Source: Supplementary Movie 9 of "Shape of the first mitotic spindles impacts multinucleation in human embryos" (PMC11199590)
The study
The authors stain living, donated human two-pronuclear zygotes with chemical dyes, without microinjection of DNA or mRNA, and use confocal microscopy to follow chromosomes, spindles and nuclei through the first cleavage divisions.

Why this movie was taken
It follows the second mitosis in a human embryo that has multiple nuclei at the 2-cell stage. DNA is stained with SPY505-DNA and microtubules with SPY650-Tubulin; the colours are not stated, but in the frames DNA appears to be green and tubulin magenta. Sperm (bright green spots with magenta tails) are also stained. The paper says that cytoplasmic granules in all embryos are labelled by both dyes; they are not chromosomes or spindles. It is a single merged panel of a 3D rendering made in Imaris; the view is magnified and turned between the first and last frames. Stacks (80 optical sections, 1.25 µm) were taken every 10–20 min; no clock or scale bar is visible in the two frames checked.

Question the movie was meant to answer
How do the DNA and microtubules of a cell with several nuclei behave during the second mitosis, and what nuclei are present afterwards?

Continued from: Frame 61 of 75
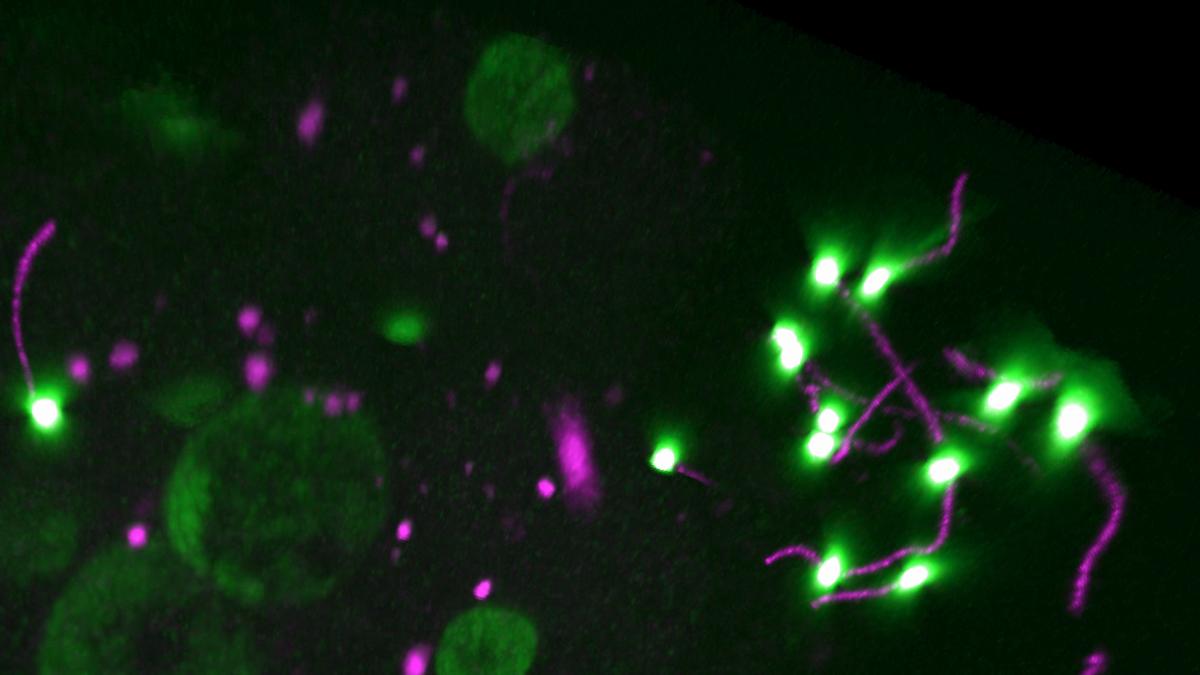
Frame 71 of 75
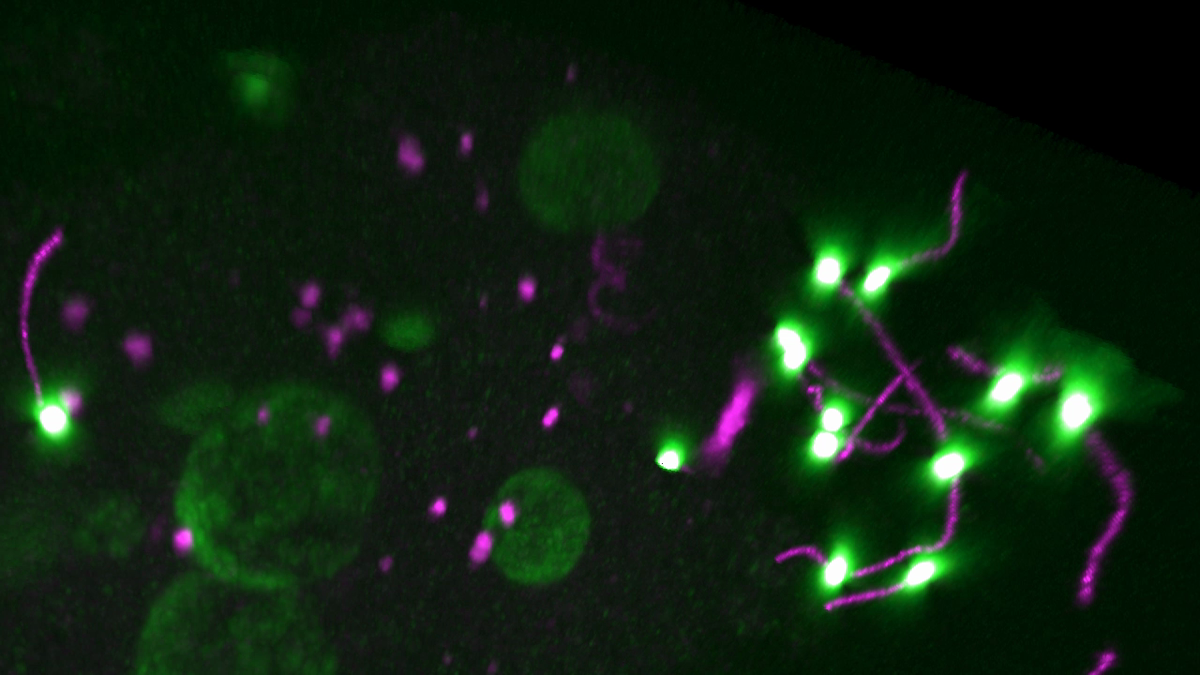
The second blastomere's daughters are now in early interphase, each with a single nucleus, and they are settling against each other after the furrow cut in. The upper nucleus has swollen by about a third in outline and its chromatin has become fainter and more even, consistent with continued import and decondensation. The lower nucleus has come fully into view and is also fainter than before, though still smaller. Neither shows a micronucleus beside it.

The cleft on the sperm-facing side has closed up until the cytoplasm forms an almost smooth outer contour. The two nuclei meanwhile moved steadily closer, their separation shrinking by about a third. Cleaving cells often round up and then flatten together, which would explain both; asters recentring the nuclei may help. The midzone bundle slid sideways, out of line with the nuclei, and tilted, ending at the embryo's edge where the cleft had been. A furrow advancing mainly from the opposite, inner side could have swept it there, but that side is hidden. The sperm outside hardly moved, so this is real. The bundle's persistence suggests that final separation is incomplete.

The presumed sperm tail followed the upper nucleus and now looks coiled. The small DNA body again stayed put, further favouring a position outside the cytoplasm. The sister blastomere remains in interphase, its multiple nuclei unmerged.

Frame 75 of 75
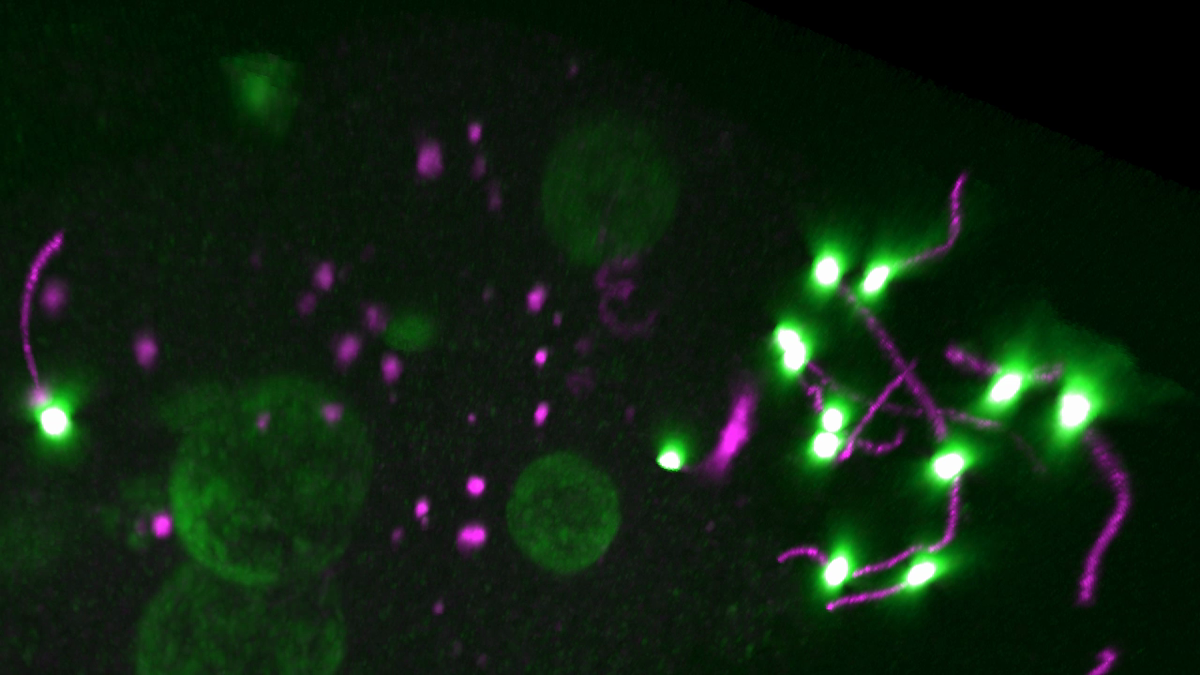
The second blastomere's daughters finish the movie in early interphase, with their single nuclei still changing position. Both nuclei kept drifting toward the side where the midzone bundle lies, and slightly closer together, while the sperm outside stayed put. The lower nucleus slid clear of the granules that had overlapped it, so it is not simply carried along with them; growing microtubule asters probably position it, though none are visible. Both nuclei look slightly larger, and the upper one is fainter; its coiled tail stays with it.

The bundle has narrowed slightly but persists in place, as expected of a midbody. In mouse 2-cell embryos cytoplasmic protein still passes between the daughters for about 15 h after the first division [PMC8843819], so separation may be incomplete here too.

The sister blastomere never divides here: its large nuclei remain intact and separate. Chromosomes from several nuclei thus shared one spindle and yielded one visible nucleus per daughter, but chromosome numbers remain unknown.

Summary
In this human two-cell embryo, both blastomeres began in interphase with several separate nuclei (frames 1–11). In one blastomere, the nuclei condensed together by frame 21, as expected if they share cytoplasmic CDK1 activity. Their envelopes evidently broke down between frames 22 and 23, and most chromosomes gathered into one mass as tubulin appeared within it. A cluster with about a fifth of the DNA signal, probably one nucleus's chromosomes, stayed outside and joined by frame 28. Tubulin caps on opposite faces (frames 37–42) sharpened into a bipolar spindle. A last small group was drawn into the band at frame 43, and the plate tightened until frame 51. From frame 52, two chromosome sets separated across a midzone and formed one nucleus each. A furrow cut in beside the midzone from frame 57, then its outer cleft closed while the nuclei enlarged and moved closer together and a probable midbody shifted to the embryo's edge (frames 61–75). The sister blastomere stayed multinucleated and undivided.

Frame numbers do not convert directly to time, because many frames up to 47 repeat a stack from a new angle. Granule rearrangements mark about 15 stack steps from envelope breakdown to anaphase, or roughly 2.5–5 h at 10–20 min each, if none was skipped.

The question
The movie answers this partly: clearly for one blastomere, not for the other. Separate nuclei condensed individually, then their chromosomes merged after envelope breakdown (frames 21–28). One apparently bipolar spindle aligned them (frames 43–51) and separated them into two sets, giving one visible nucleus per daughter (frames 57–75). Multinucleation was therefore lost through mitosis, without nuclei fusing in interphase. The early spindle was poorly resolved in frames 28–36; the strand that might suggest a third pole appears continuous with the sperm tail. No DNA was seen left behind in the dividing cell. The small body that stayed apart drifted with the sperm, so it probably lies outside the cytoplasm. Chromosome numbers are unknown. The sister blastomere still had several intact nuclei at frame 75, so its mitosis was not seen.

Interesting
1. The sister blastomere remained in interphase throughout its neighbour's division. Its nuclei may have been delayed by incomplete replication or DNA damage, or simply be slow. Some asynchrony is usual: in human embryos that led to live births, the two blastomeres divided at the same time in only 12% of cases [PMC11151110]. The asynchrony here is clear; the cause is a guess. EdU and γH2AX staining, with longer imaging, would test it.

2. A presumed fertilizing sperm tail lay among the dividing cell's nuclei from the start, met its chromosomes in prometaphase, looped from one spindle pole by frames 43–51, then followed one daughter nucleus and looked coiled by frame 71. In human zygotes the sperm axoneme associates with one pole at the first mitosis [PMC5992222]; here it seems to stay tethered through the second and to be inherited by only one cell. I am fairly confident of the association, less of the tether. Centrin and acetylated-tubulin staining, or correlative electron microscopy, could show the link.

3. The daughter nuclei differ at frame 75: the one with the tail has about 1.4 times the outline area and is fainter. This could mean unequal chromatin content or faster nuclear growth, but viewing depth may contribute, so confidence is low. Volume measurement in the raw stacks and single-cell sequencing of each daughter would distinguish these.

